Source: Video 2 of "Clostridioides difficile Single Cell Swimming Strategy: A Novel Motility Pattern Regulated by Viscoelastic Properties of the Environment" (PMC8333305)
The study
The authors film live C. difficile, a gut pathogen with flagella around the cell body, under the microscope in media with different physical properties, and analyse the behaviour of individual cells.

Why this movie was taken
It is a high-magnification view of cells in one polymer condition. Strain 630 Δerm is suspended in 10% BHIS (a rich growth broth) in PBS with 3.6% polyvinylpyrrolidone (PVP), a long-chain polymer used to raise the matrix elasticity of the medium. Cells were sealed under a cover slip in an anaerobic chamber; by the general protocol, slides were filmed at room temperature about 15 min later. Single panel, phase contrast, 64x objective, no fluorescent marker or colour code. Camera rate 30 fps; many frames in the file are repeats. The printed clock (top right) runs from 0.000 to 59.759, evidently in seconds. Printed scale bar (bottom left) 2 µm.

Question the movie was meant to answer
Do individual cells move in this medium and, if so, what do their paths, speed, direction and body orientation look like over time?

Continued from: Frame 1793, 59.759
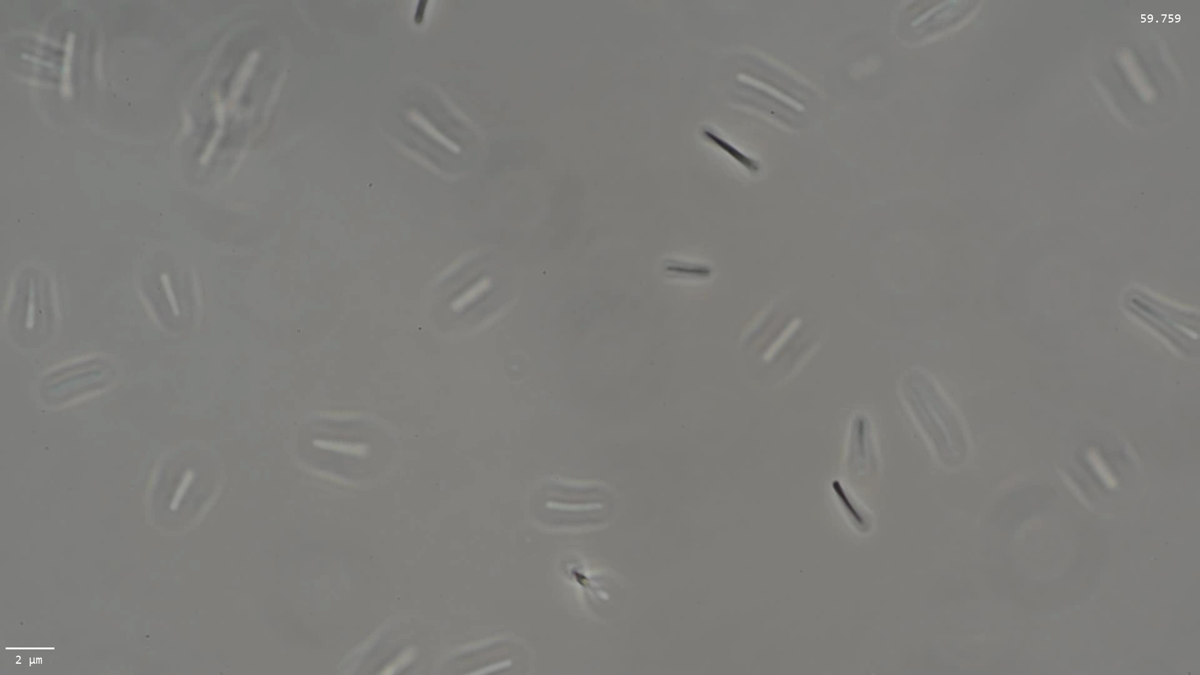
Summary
Flagella probably drive these *C. difficile* cells forward along their long axes, since most swim on different headings too far and too straight for diffusion or shared flow. The filaments are unresolved. From the first seconds to 59.8 s most cells hold about 3–4 µm/s by the printed bar, a little over one body length per second. Single runs cover 16–26 µm (9.3, 18.4, 25.9, 52.2 s), often crossing focal depths.

Bodies wobble and roll: a joined pair alternates smoothly between two outlines and one (9.3–12 s), and a bent cell's kink flips and returns (34.5–37 s). Some cells curve without slowing (from 34.5 s). Many overlaps leave headings unchanged, but two cells turn each other at 27.1 s, and one swimmer halts against a non-advancing rod for about 3 s, then leaves with its former rear pole leading (25.6–30 s). One cell pivots in place throughout, probably tethered. The rod below it stays attached but is turned and shifted by contacts, arguing against bulk flow. Steady thrust balanced by drag explains the near-constant speeds.

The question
The movie answers this largely. Individual cells move in 3.6% PVP: most paths are nearly straight, speed is steady, headings vary, and bodies lie along their paths with some wobble (2.9, 9.3, 44.7, 52.2 s). Smaller numbers curve (34.5, 37.2, 56.6–59.8 s), one loops through depth (41–48 s), and a few pivot or stay put. At 0.1-s resolution I saw one clear reversal, after a collision (28.4 s), and no tumble-like stop in free swimmers. Tracks last only seconds before cells leave view, so rarer reversals would be missed. Speeds are projections, and the bar is doubtful: a lower-magnification film in the study's companion movies at 3.6% PVP gives about 11 µm/s, and published work 12–13 µm/s [PMC10098170].

This movie has no control, but the companion films help. Without PVP (in full-strength broth), cells mainly drift together. At 0.4–0.8% they move slowly and stay local, at 1.8% annotated tracks run back and forth, and at 3.2–3.6% runs are long with few reversals. So PVP changes the behaviour; these films alone do not separate elasticity from viscosity.

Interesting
1. The one reversal swaps the leading pole without turning the body around (28.4 s), like the back-and-forth tracks at 1.8% PVP. Whether contact triggers it is unknown. Labelled flagella would show if the bundle moves to the other pole, and longer, wider tracking how often free cells do this.

2. Paired and bent cells roll about 0.6–1 times per second (9.3–12, 34.5–37 s), changing smoothly between frames. Counter-rotation against the flagella is the probable cause. Other cells curve in opposite senses without slowing (34.5–37.2, 58.8 s), perhaps through off-axis thrust. High-speed imaging of body and filaments in three dimensions would link roll, thrust and steering.

3. One cell sweeps a cone about a fixed pole roughly every 4 s until about 45 s, then turns irregularly. It is probably tethered by a pole or filament and turned by its own motors, perhaps an early adhesion step, or merely stuck to glass. Comparing flagellin, motor and pilus mutants, and coated with plain glass, would separate these.

